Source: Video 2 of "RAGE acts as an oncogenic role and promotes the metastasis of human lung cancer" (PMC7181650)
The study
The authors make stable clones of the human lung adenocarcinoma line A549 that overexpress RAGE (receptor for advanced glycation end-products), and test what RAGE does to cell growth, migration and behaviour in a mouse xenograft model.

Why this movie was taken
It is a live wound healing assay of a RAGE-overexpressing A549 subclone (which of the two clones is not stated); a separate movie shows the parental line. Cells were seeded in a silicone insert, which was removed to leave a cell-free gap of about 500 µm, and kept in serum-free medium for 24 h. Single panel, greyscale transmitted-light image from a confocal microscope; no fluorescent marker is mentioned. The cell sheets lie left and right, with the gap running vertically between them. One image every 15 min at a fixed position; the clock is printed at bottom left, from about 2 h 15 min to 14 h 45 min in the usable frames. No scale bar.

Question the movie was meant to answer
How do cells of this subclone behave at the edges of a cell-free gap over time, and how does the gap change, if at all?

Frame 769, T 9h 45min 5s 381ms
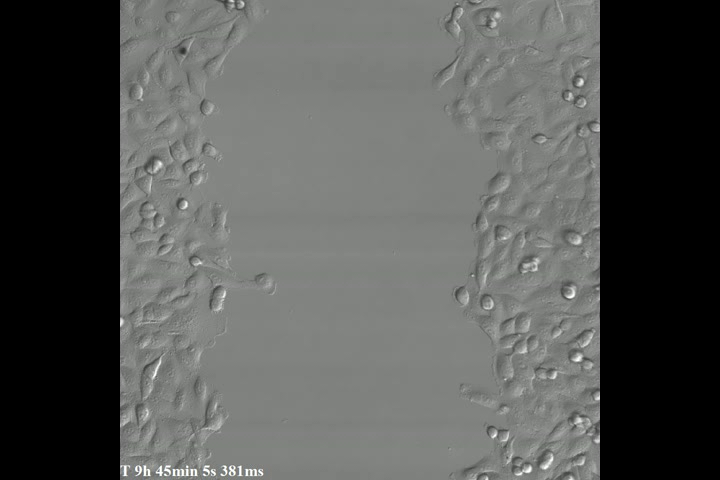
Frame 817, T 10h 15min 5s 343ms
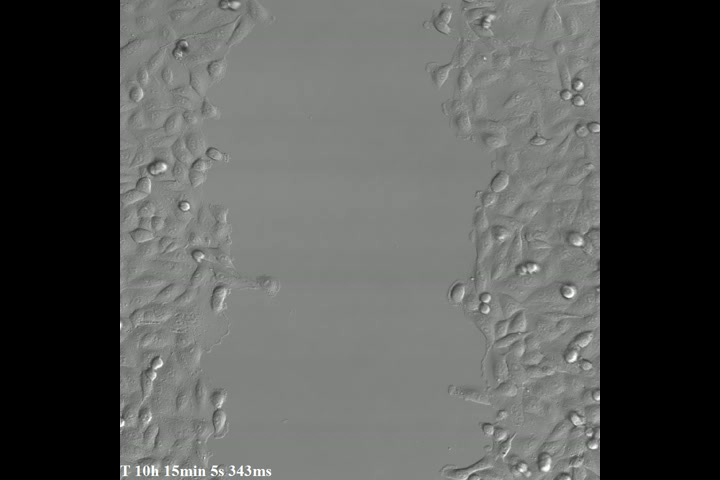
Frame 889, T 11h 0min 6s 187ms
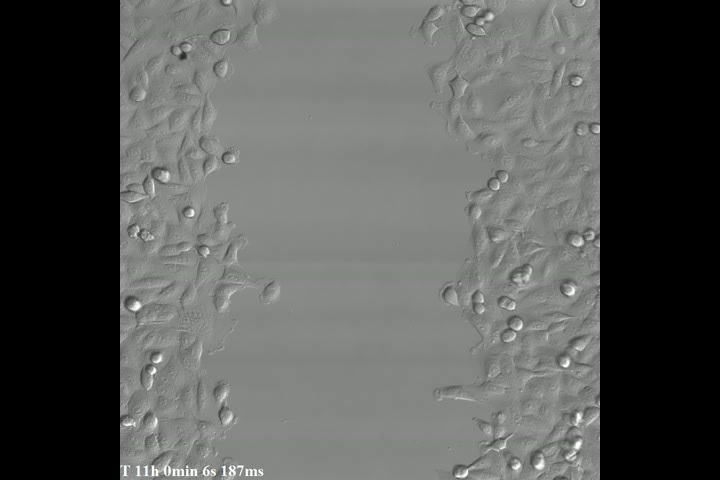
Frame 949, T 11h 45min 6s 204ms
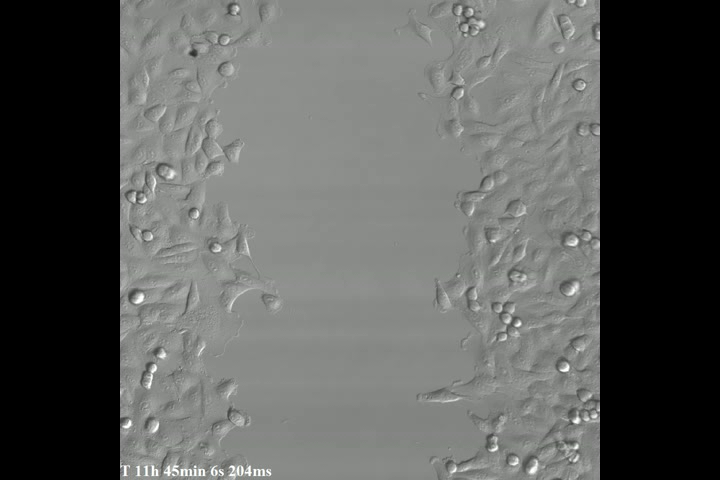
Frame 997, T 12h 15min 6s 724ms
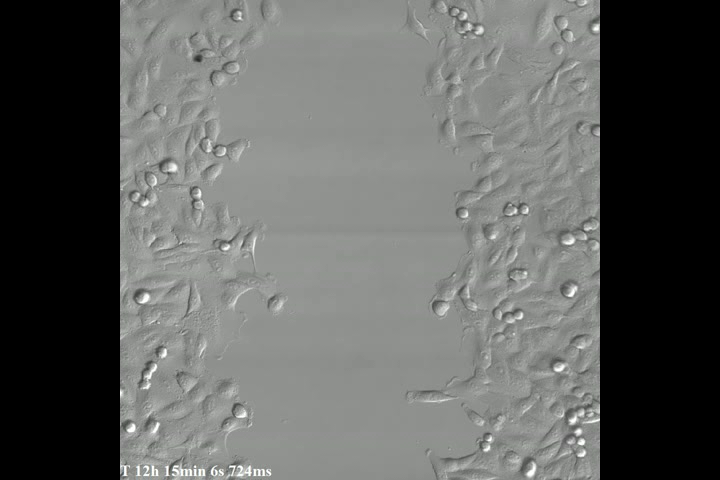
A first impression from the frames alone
A lobed, blebbing mass persists for about 3 h, then its group re-spreads instead of dying. A bright spindle cell rounds by 9h45 and becomes a multi-lobed body that swells, contracts and smooths until about 12h45. A flat cell rounds against it and by 13 h there are four smooth bodies. From 13h45 to 14h45 the group flattens into elongated cells, with no visible scattering of fragments. A prolonged, blebbing rounded state followed by spreading would fit delayed or abnormal mitosis, mitotic slippage, a multipolar division, or a reversible blebbing contraction. Entosis or close apposition with the neighbour is less likely but possible. The notes end on 'two separate cells' and do not follow the recovery.

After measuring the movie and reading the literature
Blebbing body recovers hours after a division
One bright body in the cell sheet that looked like a cell stuck in division or dying most likely came from a division more than four hours earlier; it contracted, bubbled for about three hours, smoothed and stretched out again, while the cell beside it divided normally.

What is untested comes first: there is no nuclear, membrane or caspase marker, so the number of nuclei, separation of the sisters and cause of the contraction cannot be settled. The full event was seen in one body in one movie.

That body is real, and its story begins before the first reader picked it up. Followed backwards through every 15-min image, the 'bright spindle cell' appears to be the product of a division: a flat cell rounds by 4h45, shows a plate-like band at 5h00, is bilobed and blebby at 5h15 and two bodies by 5h30. The two stay in contact and by 6h30-7h15 form one raised, bilobed spindle, stable to 9h15.

At 9h30 it retracts; it is lobed at 9h45, two round bodies plus a bleb at 10h00, swollen at 10h45-11h15 and a smooth oval by 12h45. The flat neighbour then rounds beside it and divides at 13h00, and its daughters flatten by 14h15. The original body re-elongates at 14h00-14h45 into a raised spindle. So 'the group re-spreads' joins two fates, and 'four bodies' are better read as three outlines.

This lineage argues against a second mitosis: A549 control cells double in about 19 h (PMC6039982), and the contraction comes about 4.5 h after the plate. Fourteen other divisions, scored by eye in both movies, ran from rounding to flattening in about 1-2.5 h; a nearby suspected rapid second division proved to involve other cells. Against this, one parental pair stayed round for about 3.5 h, some round cells persist for hours, the lineage is weakest at 5h15-5h45, and no number separated the lobed from the smooth stage.

The best reading is therefore a reversible blebbing contraction of a post-mitotic unit (inference, 70%), as two apposed sisters or a binucleate cell. Reversed apoptosis is untested; engulfment is unlikely.

Nothing shows a RAGE effect. The parental movie has a partial likeness only: a smooth-lobed bright body that becomes a spindle, with its origin unseen. The paper uses the movies for migration and does not describe the event in the text, Figs 1, 3, S2 and legends examined. Bilobed sister units (PMC6702736) and blebbing without death (PMC10778383) are known; only the late second contraction in one adherent body is left as new. Nuclear, membrane and caspase reporters with counts in both lines would settle it.

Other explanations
1. Delayed mitosis, slippage or multipolar division at 9h45-12h45: about 12%. For: rounded, lobed, two bodies at 10h00. Against: plate and division only 4.5 h earlier; no plate in A; the two new balls at 13h00 come from the neighbour. It returns if the lineage link at 5h15-5h45 is wrong.
2. Apoptosis begun and reversed: about 8%. For: shrinkage, blebbing, recovery, serum-free medium. Against: no caspase readout, and blebbing is not specific. Untested.
3. Apoptosis completed, with only the neighbour's daughters spreading: about 2%. Against: A is outlined in every image 12h45-14h45.
4. Entosis and release: about 5%. For: faint halo round A at 11h30-12h00. Against: the neighbour rounds beside A (12h45).
5. Overlap of unrelated cells in projection, or focus/encoding: about 3%. Against: neighbouring cells are stable and sharp in the same images.

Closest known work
Nearest opened: PMC6702736 (passages): detached fibroblast sisters remain bilobed for hours, then separate by cytofission on re-adhesion or, in some, regress to binucleate. Same: a bilobed post-mitotic unit. Differs: suspension, fibroblasts, labelled. What is left as new: only the late second, blebbing contraction with recovery in an adherent A549 subclone, in one body.
PMC10778383 (opened, passages): 0-5% of untreated HT1080 cells bleb spontaneously; daughters bleb as they respread after division; induced blebbing is reversible.
PMC6039982 (opened, passages): A549 lineage tracking, 19 h doubling, abnormal rounding and failed cytokinesis under a toxin.
PMC5412395 (opened, passages): v-Src causes furrow regression.
PMC5655817 (opened, passages): recovery after shrinkage and blebbing once an apoptosis inducer is removed.
PMC5438690 (not opened; abstract opening): more binucleate cells in spheroids.
Small search; absence of a match is weak evidence.

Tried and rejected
Image-to-image correlation as a blebbing detector: not specific (random sheet 0.88, A lobed 0.88). Local texture and bright-maxima count: no separation. Footprint after 11h30: contaminated. Relief integration and watershed: undersegmented, rough sizes only; A 78-87 px at 12h45-13h15 against daughters 45-64 px, but its two pieces were 56 and 31 px at 13h00. Rapid second division of nearby daughters as a counter-example: not found. Automated rate of lobed bodies: not attempted, bright cells merge. Duration of other divisions was scored by eye, one reader, at 15-min steps. RAGE search: no link to blebbing or cytokinesis in titles and abstracts.

